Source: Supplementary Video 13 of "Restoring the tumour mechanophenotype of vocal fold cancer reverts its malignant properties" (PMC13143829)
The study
The authors compare non-cancerous human keratinocytes (HaCaT, called NC) with patient-derived vocal fold cancer cell lines from an early (T1) and an advanced (T3) tumour. They study adhesion to the matrix and between cells, collective movement and responses to mechanical stimuli.

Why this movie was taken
It is part of a set testing what laminin-binding integrins do in sparse cell clusters; companion movies show T1 and T3 cells, and cells given an E-cadherin antibody. Here NC cells grow on plastic coated with collagen I and fibronectin. Function-blocking antibodies against integrin α3 (P1B5) and integrin α6 (P5G10), 10 µg/ml, are added to the medium at 17 h, so the earlier part should be before treatment (the caption does not say outright that 17 h is counted from the first frame). Single panel, greyscale transmitted-light images with no fluorescent marker. Incucyte S3, ×20, one image every 60 min for 23 h. No clock or scale bar is visible in the frames supplied.

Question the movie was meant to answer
Does blocking integrins α3 and α6 together change the cells' shape, edges, contacts or movement, and if so how?

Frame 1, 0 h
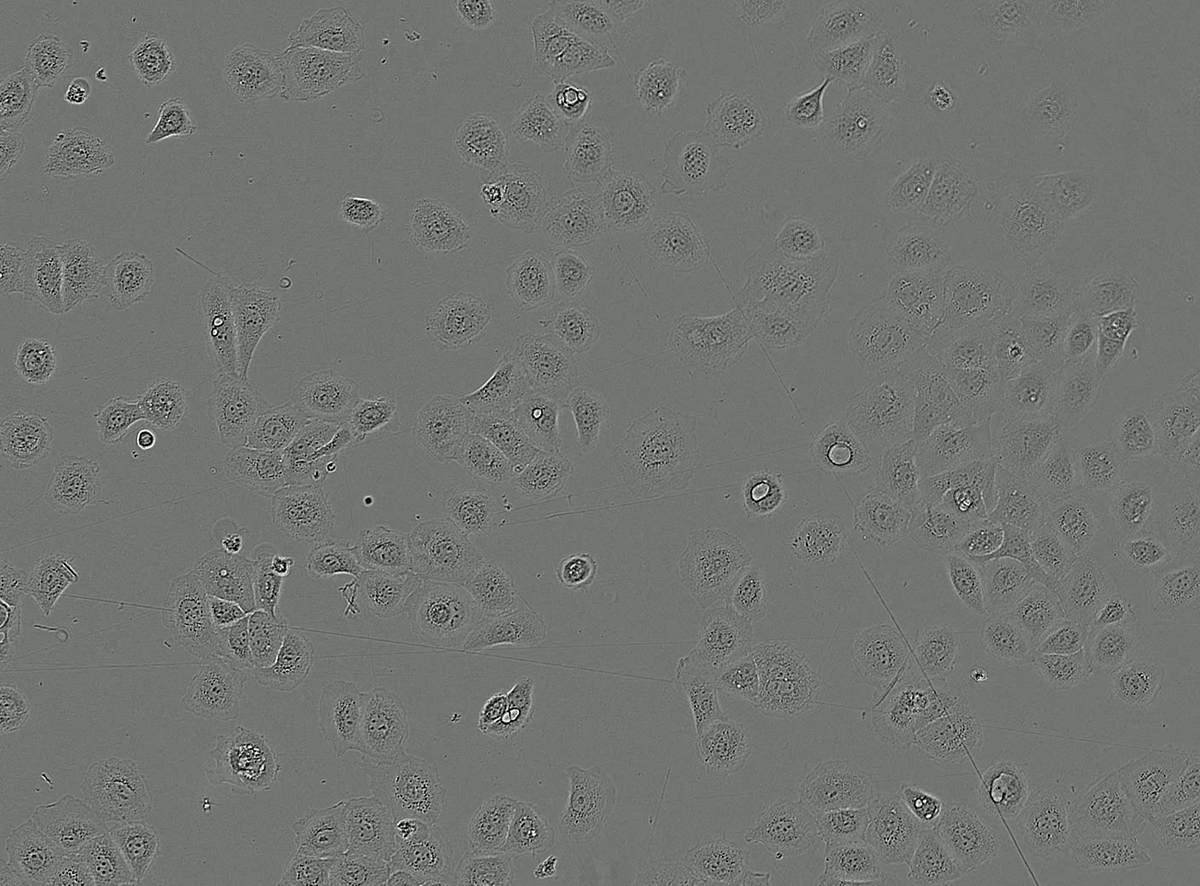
These HaCaT keratinocytes are attached and well spread, with both substrate and neighbour adhesion apparently working, and should still be untreated. Many are broad discs, with a granular centre around the nucleus and a thin lamella extending to the cell edge. Single cells, pairs and small islands share the field, with more crowded groups on one side. Within islands, cells meet along continuous borders, some straight and sharply outlined, while their free margins keep a lamella. This fits cadherin-based adhesion with protrusion at the open edge, although no molecule is labelled. A few cells taper to a tail or have concave sides, suggesting tension between anchor points. The few compact, rounded cells could be dividing, dying or poorly attached; one frame cannot separate these.

Keratinocytes are known to grip collagen I through α2β1 and fibronectin mainly through α5β1. They also secrete laminin-332, which α3β1 binds to support spreading and directed migration, and which α6β4 binds to anchor keratin filaments at hemidesmosomes. Blocking α3 and α6 therefore asks how much these cells depend on their own laminin when other ligands remain available. If they do, lamellae, island cohesion or movement should change after 17 h; if the collagen and fibronectin receptors suffice, little may change.

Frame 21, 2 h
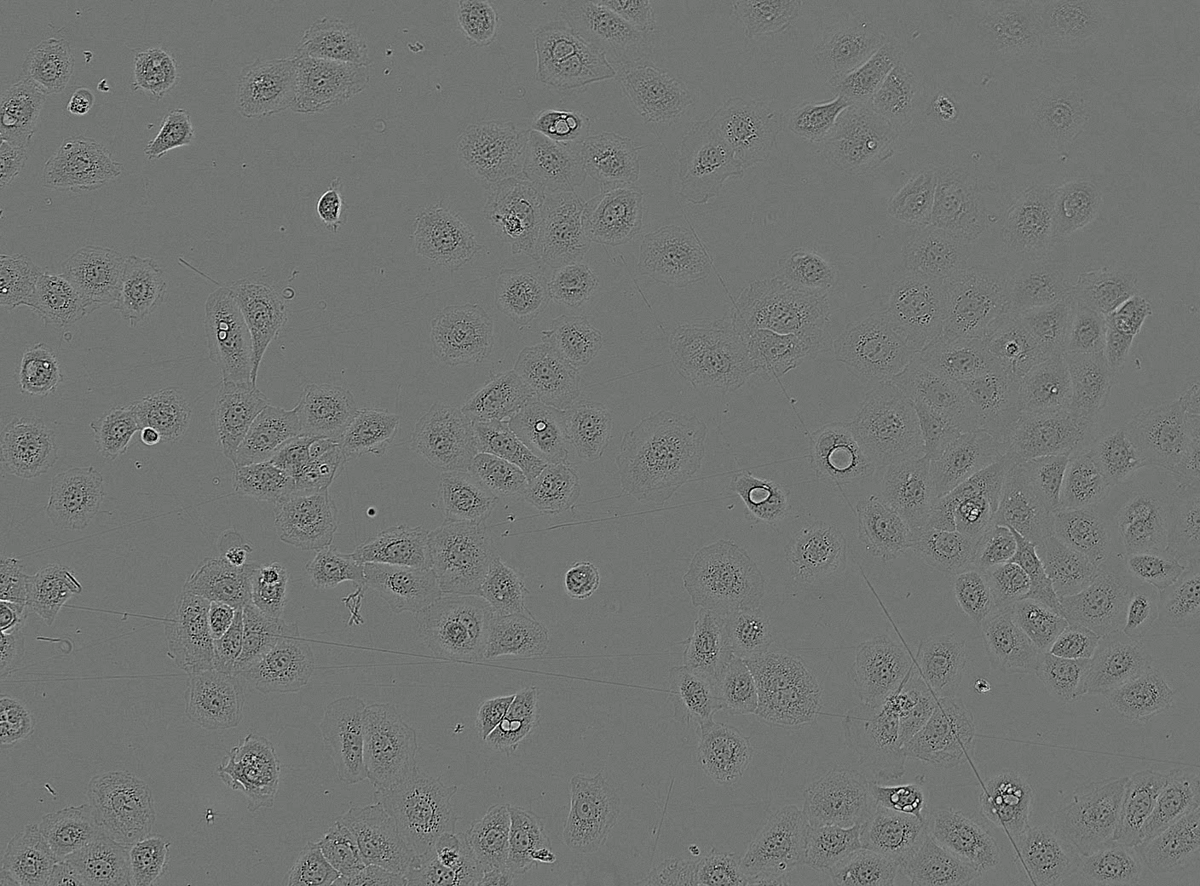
The keratinocytes are remodelling their lamellae and contacts while staying well attached, which gives a picture of normal behaviour before the antibodies. Most shift by less than a cell diameter in 2 h, and islands hold together while neighbours slide and change shape. In one island, a tapered cell draws up against two others, and a long straight border separates that pair by 2 h. In another, a cell with a taut, concave side fills out. Several separate cells near the upper centre now touch. Probably Rac- and Arp2/3-driven lamellae bring edges together, then cadherin junctions and actomyosin tension straighten the borders; none of this is labelled.

The compact cells now look like more than one population. One wanders without flattening and another stays rounded in place, arguing against brief mitotic rounding for these two, whereas two vacuolated cells spread into angular or tapered shapes and so remain able to adhere. This spontaneous variation must be allowed for when judging the effect of blocking α3 and α6.

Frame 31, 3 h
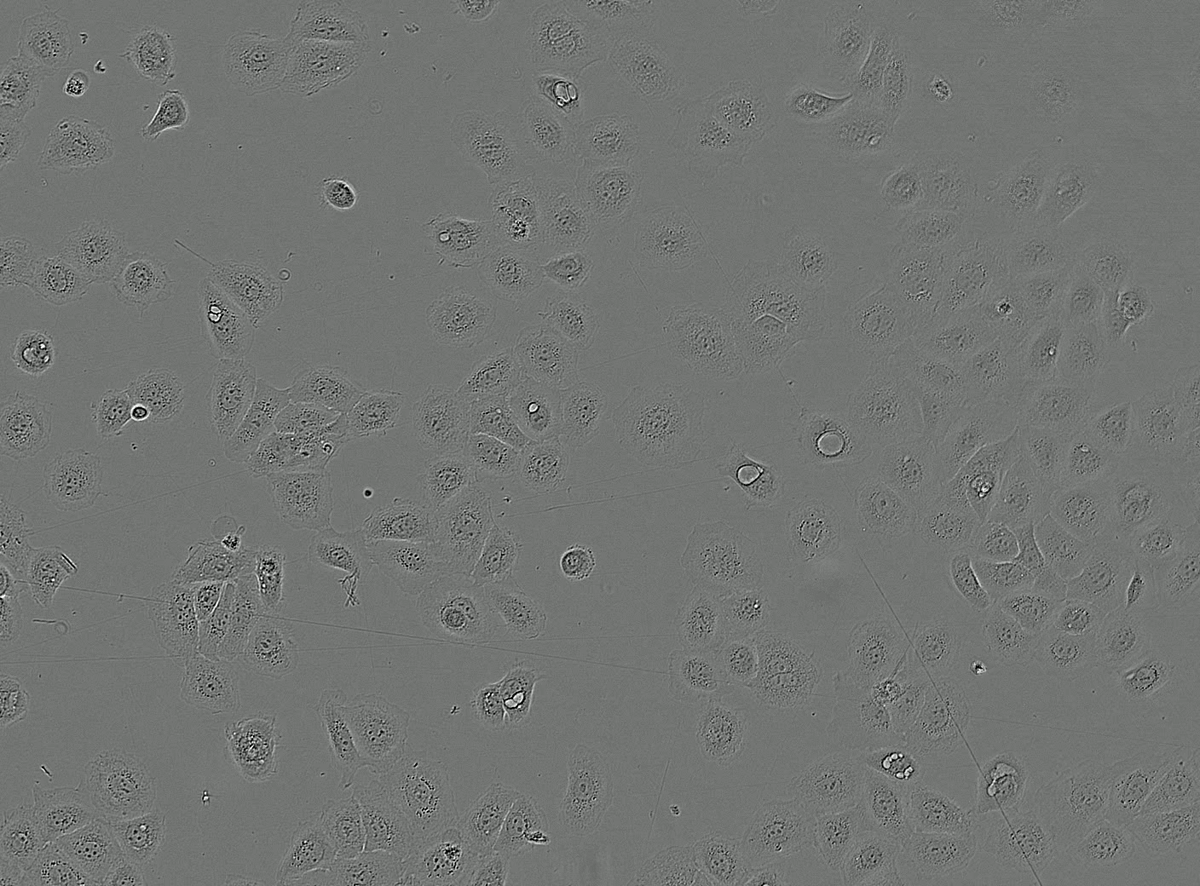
The keratinocytes keep exchanging contacts by releasing one attachment while reinforcing others, still in what should be the untreated period. In the left-hand pair, one cell has lost the long tail that reached the island below and is now shorter and broader, yet it stays pressed against its partner. This fits rear detachment by actomyosin contraction and adhesion disassembly, although hourly images cannot show whether the tail peeled off the matrix or let go of a neighbour first.

In the island below, small vacuolated cells flatten into the sheet and a sharp border appears beside them. Its lowest cell now meets a neighbour, joining two groups across a concave free margin that suggests tension. Farther up, a previously separate disc grows a ragged lamella and moves against a cluster.

Allowing for a small shift of the whole field, most other cells barely move. Release of a single tail is therefore normal turnover; after 17 h, only more widespread or lasting retraction would suggest α3/α6 dependence.

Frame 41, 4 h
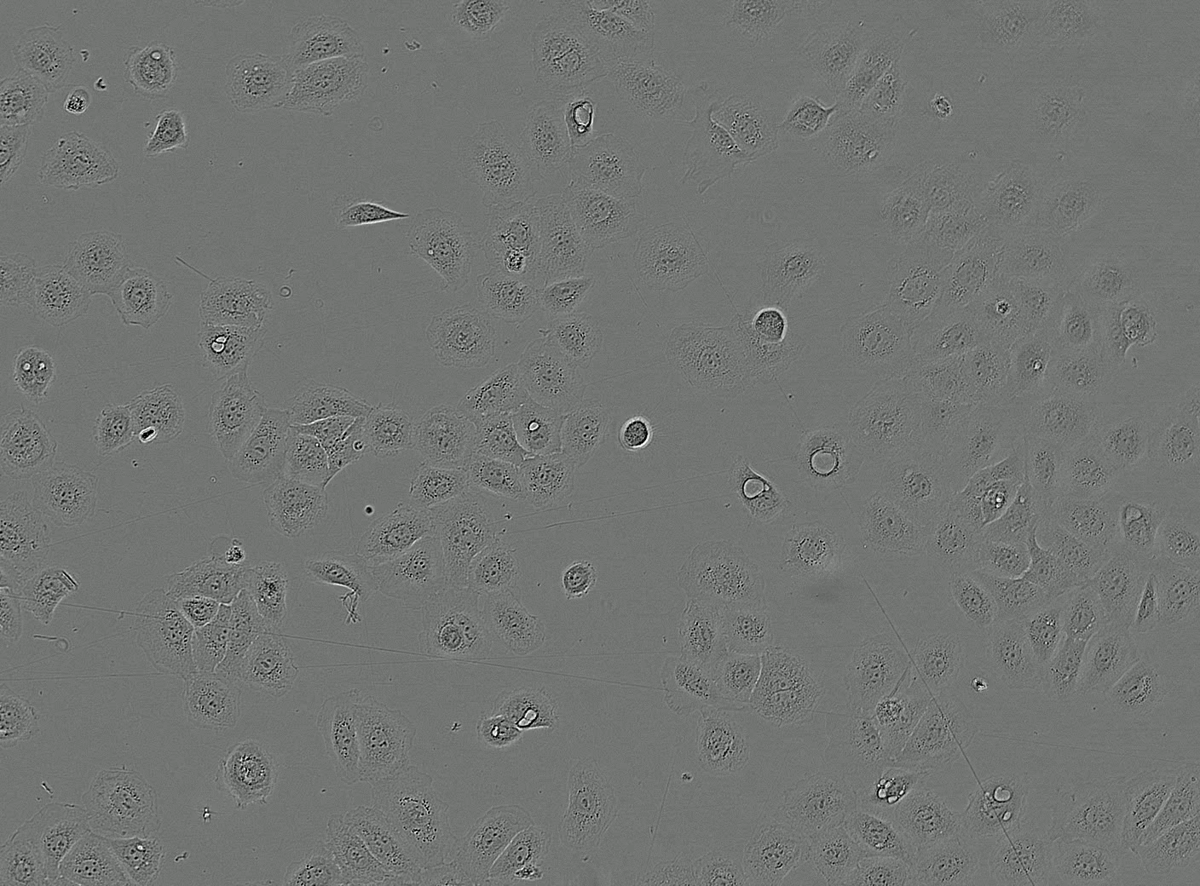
At least one keratinocyte has rounded up, probably to enter mitosis while the culture is still expected to be untreated. A large, flat disc right of the central cluster becomes a small, bright-rimmed sphere within an hour. Mitotic keratinocytes are known to disassemble focal adhesions and stiffen their actomyosin cortex; daughter cells would support this reading, whereas blebbing would favour death. A second sphere, lying against a spread neighbour, might be another.

A compact cell, probably the earlier wanderer, now stretches into a teardrop pointing toward a neighbour, so it can polarise and was not permanently unable to elongate.

Allowing for a small field shift, the bridge seen at 3 h between the two left-central groups has let go, so that join was temporary. In the upper group, cells draw inward and their borders become sharper, with a taut, concave free edge, consistent with contractile tension held by cell-cell junctions. Isolated rounding and lost bridges therefore belong to the baseline, not to α3/α6 blockade.

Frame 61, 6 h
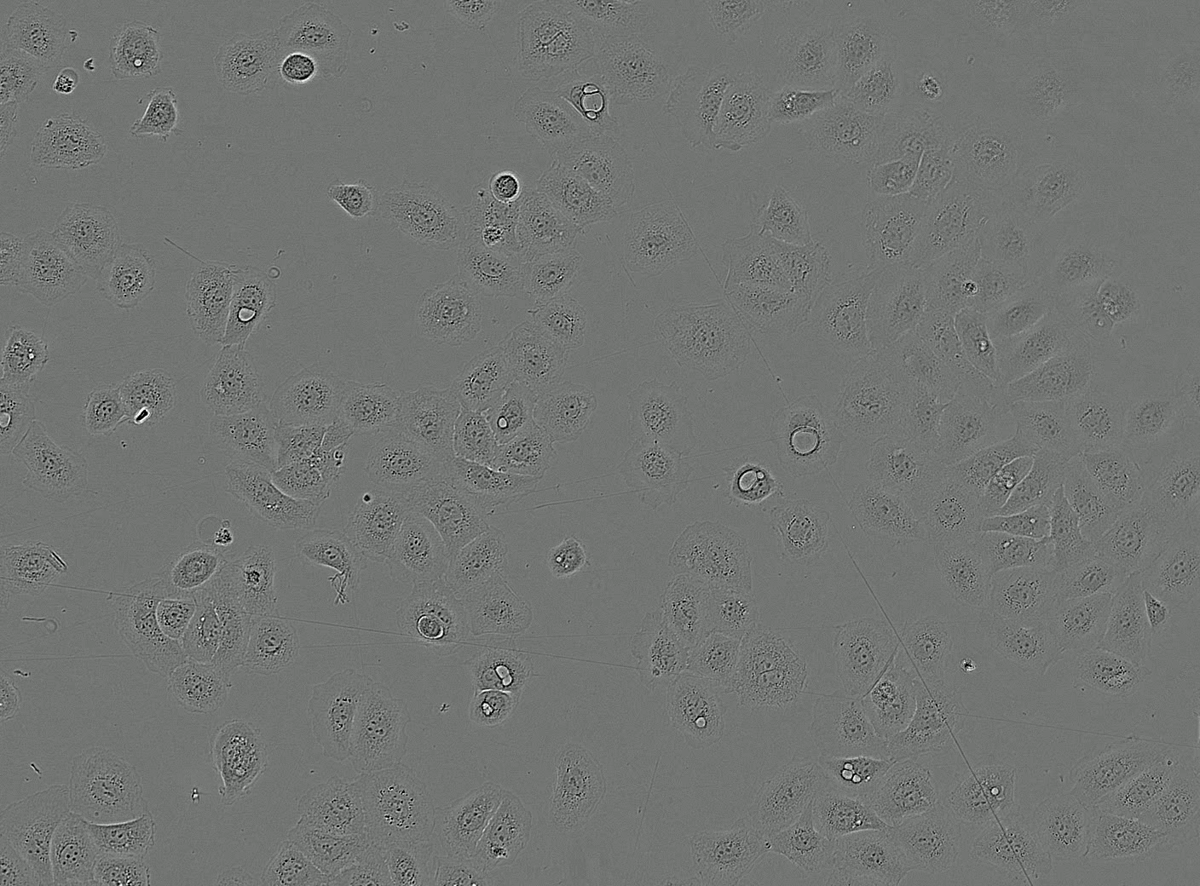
The rounded keratinocyte right of the central cluster has divided, which settles its identity as mitotic. By 5 h it has become two compact daughters side by side, and by 6 h both have flattened into small discs that still lie together. Rounding, cytokinesis and respreading therefore take only about 2–3 h, so the daughters rebuild matrix adhesion quickly, probably using collagen and fibronectin receptors with or without α3/α6. The second sphere also seems to have divided: two thin cells meet at a bright, straight border at 5 h, and more cells are spread there at 6 h. Two other cells, near the top left and in the upper central island, have newly rounded and may be next.

In the left-hand pair, the vacuolated cell slides up beside its partner, turning their shared border upright. Contact is kept while substrate grip is remodelled. The teardrop cell shortens again, so its polarity was brief. Division and respreading are a useful baseline for adhesion after 17 h.

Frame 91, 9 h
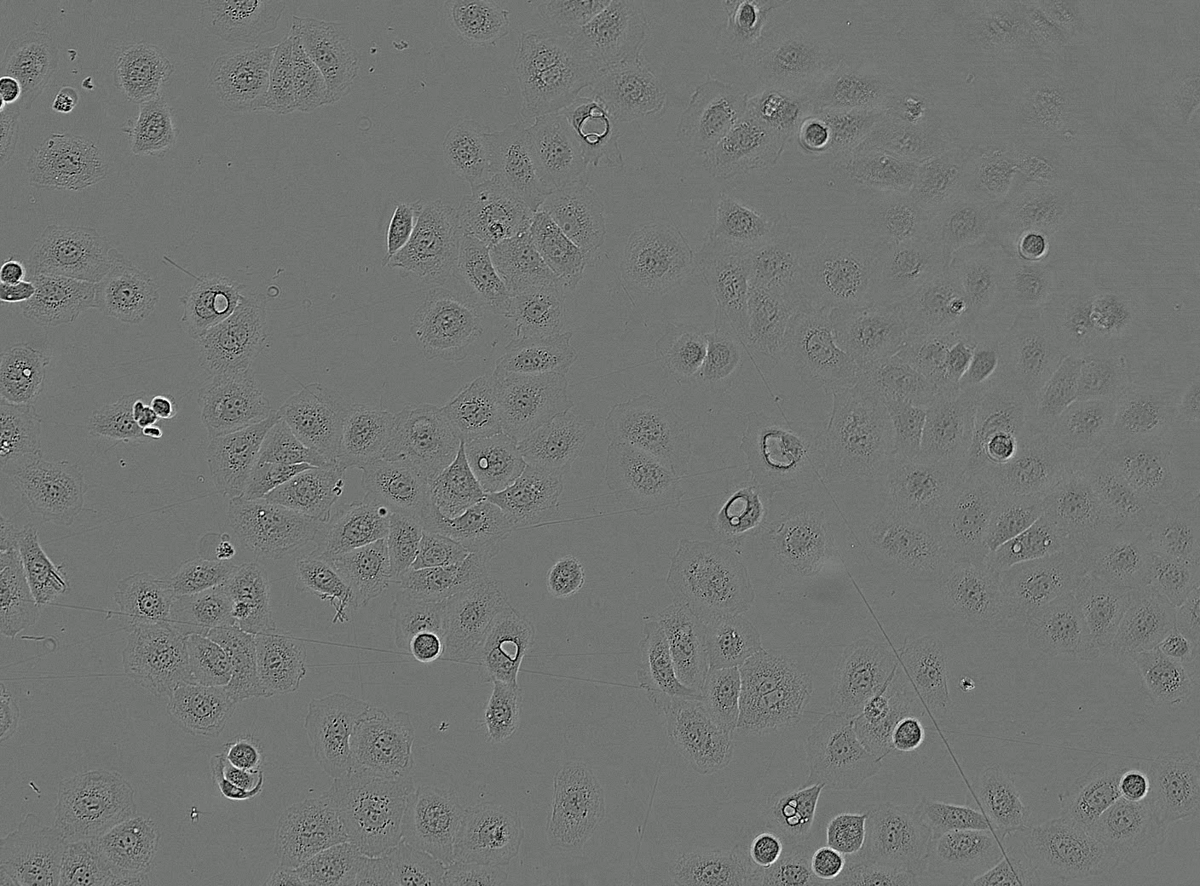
Many of these keratinocytes are now dividing while the culture should still be untreated. Both cells flagged at 6 h split by 7 h, and their apparent daughters flatten by 8–9 h. In the central cluster, a flat cell rounds and divides within an hour; the ruffled, blebbing daughters spread by 9 h, forming thin cells with a sharp shared border. In the island to its upper left, a sphere at 7 h becomes two compact cells, then wedges fitted among neighbours. Daughters therefore regain both matrix grip and cell contacts in about 1–2 h. Brief blebbing here accompanies division, so it is weaker evidence for death than I suggested at 4 h.

More spheres are present at 9 h than at 6 h, probably mostly mitotic. Rounding alone after 17 h will thus not demonstrate integrin blockade; failed respreading would be more telling.

The left-hand pair turns further, the vacuolated cell now above its partner. Lower down, a vacuolated cell becomes a stack of rounded bodies with a crescent: division, cell-in-cell release or death remain possible.

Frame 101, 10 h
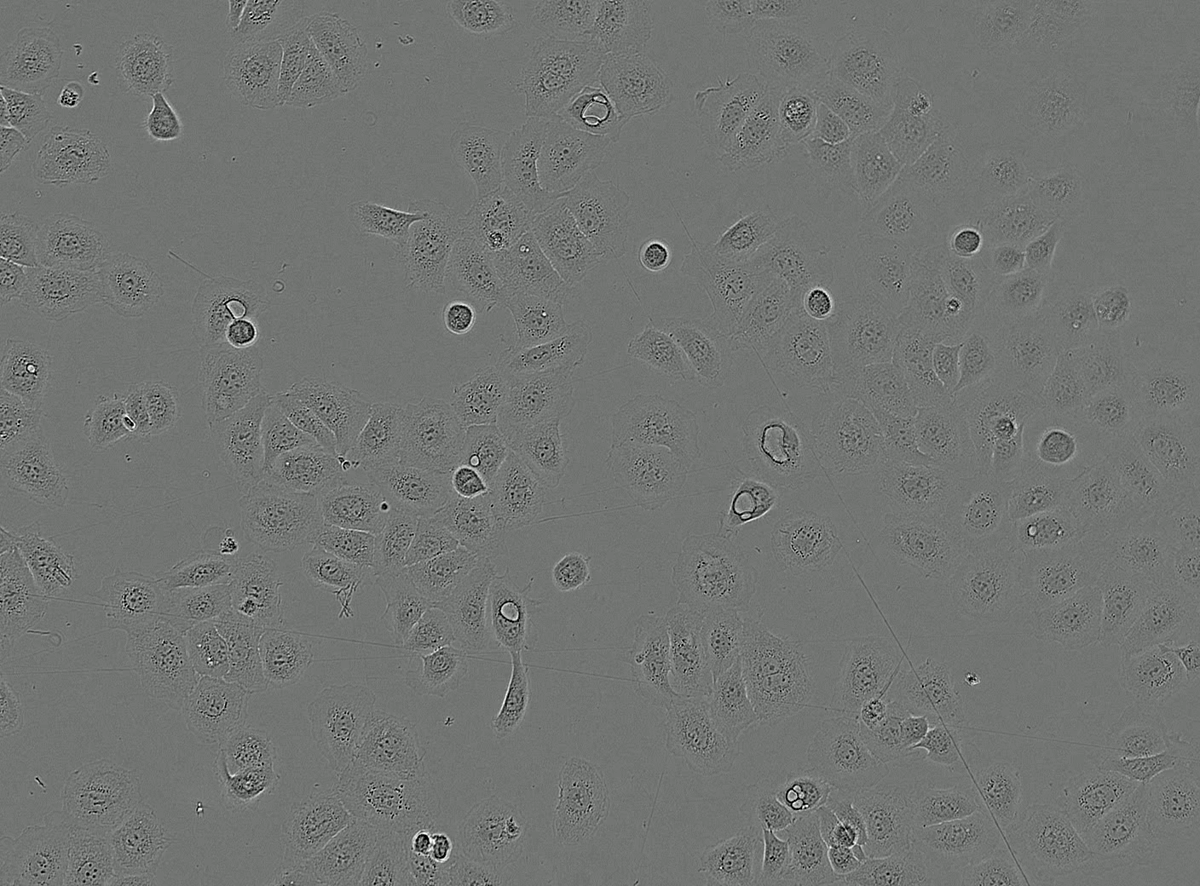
The dividing keratinocytes are largely finishing mitosis and re-gripping the substrate, as others enter. Most spheres from 9 h have become compact or flattened, paired or clustered cells, notably along the bottom edge. The blebbed bodies beside a spread cell left of centre become two thin discs pressed against it, with one small dark body left over. That implies division and respreading within about an hour. The lower-left stack is now two flattening cells, making wholesale death less likely, though cell-in-cell release remains possible. Two isolated discs near the upper centre have rounded, probably for mitosis, as has the vacuolated cell's partner in the left-hand pair; the vacuolated cell spreads around its vacuole.

Non-dividing cells remodel too. An upper-left cell contracts into a thick teardrop tethered to its neighbour, and a lens-shaped cell swings outward, spreading a lamella while its tip holds on. Below the central cluster, a cell stretches on a thin neck, suggesting tension across a persisting contact. Such tethered shapes before treatment are not evidence of α3/α6 blockade.

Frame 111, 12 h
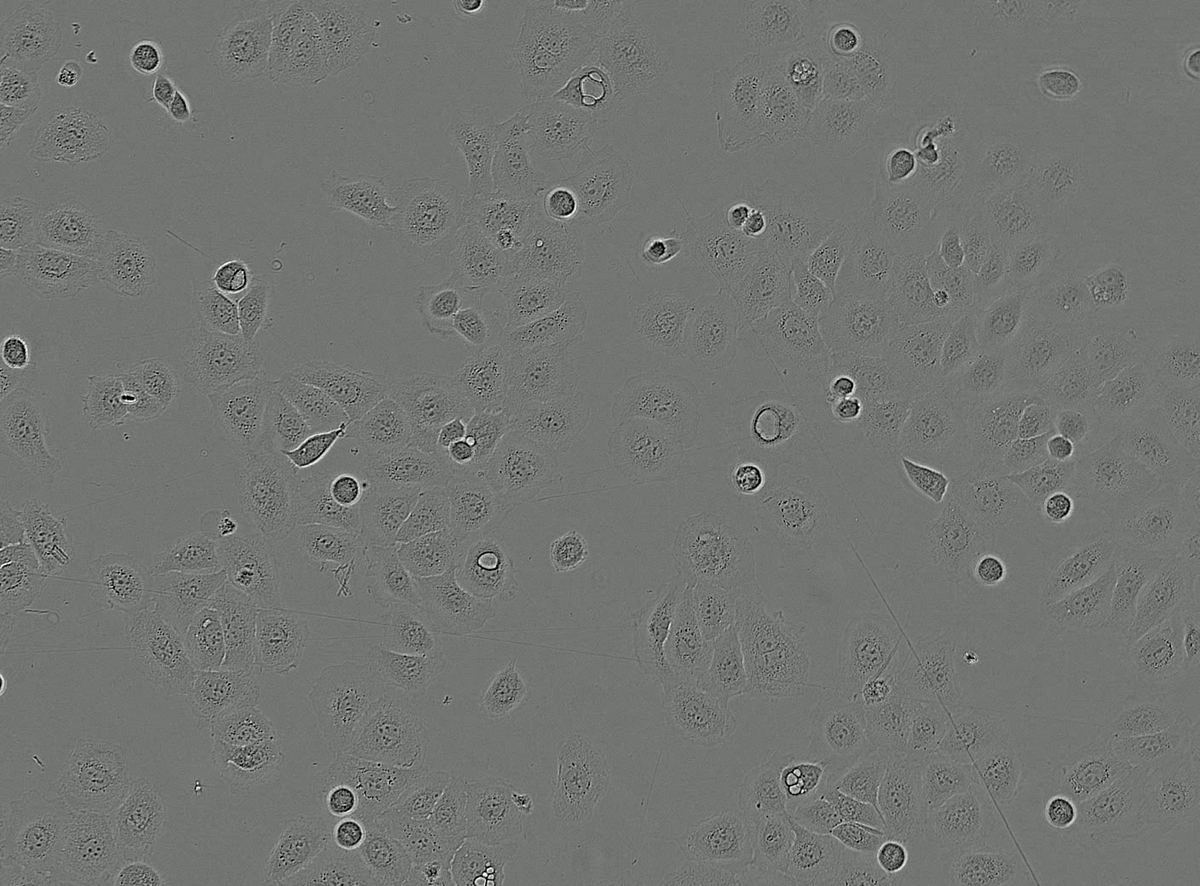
These keratinocytes are still cycling briskly before the expected antibody addition: cells rounded at 10 h have mostly divided and re-gripped the substrate, while others round up, probably for mitosis. In the left-hand pair, the rounded partner has become two flat cells sharing a sharp border. The vacuolated cell above them has in turn rounded, so it may be entering mitosis. An isolated sphere near the upper centre is now two compact daughters extending lamellae while still touching.

The tethered teardrop at the upper left has been replaced by two small compact cells, so its contraction at 10 h may have been preparation for division rather than simple remodelling. Below the central cluster, the thin neck has gone and both cells have broadened, consistent with release of a strained contact while matrix adhesion holds. In the left-central island, one cell contracts into a bright-edged spindle, probably by actomyosin tension.

An irregular, blebbed body at the upper right could be dying or dividing. The baseline thus combines rapid respreading with local contact loss.

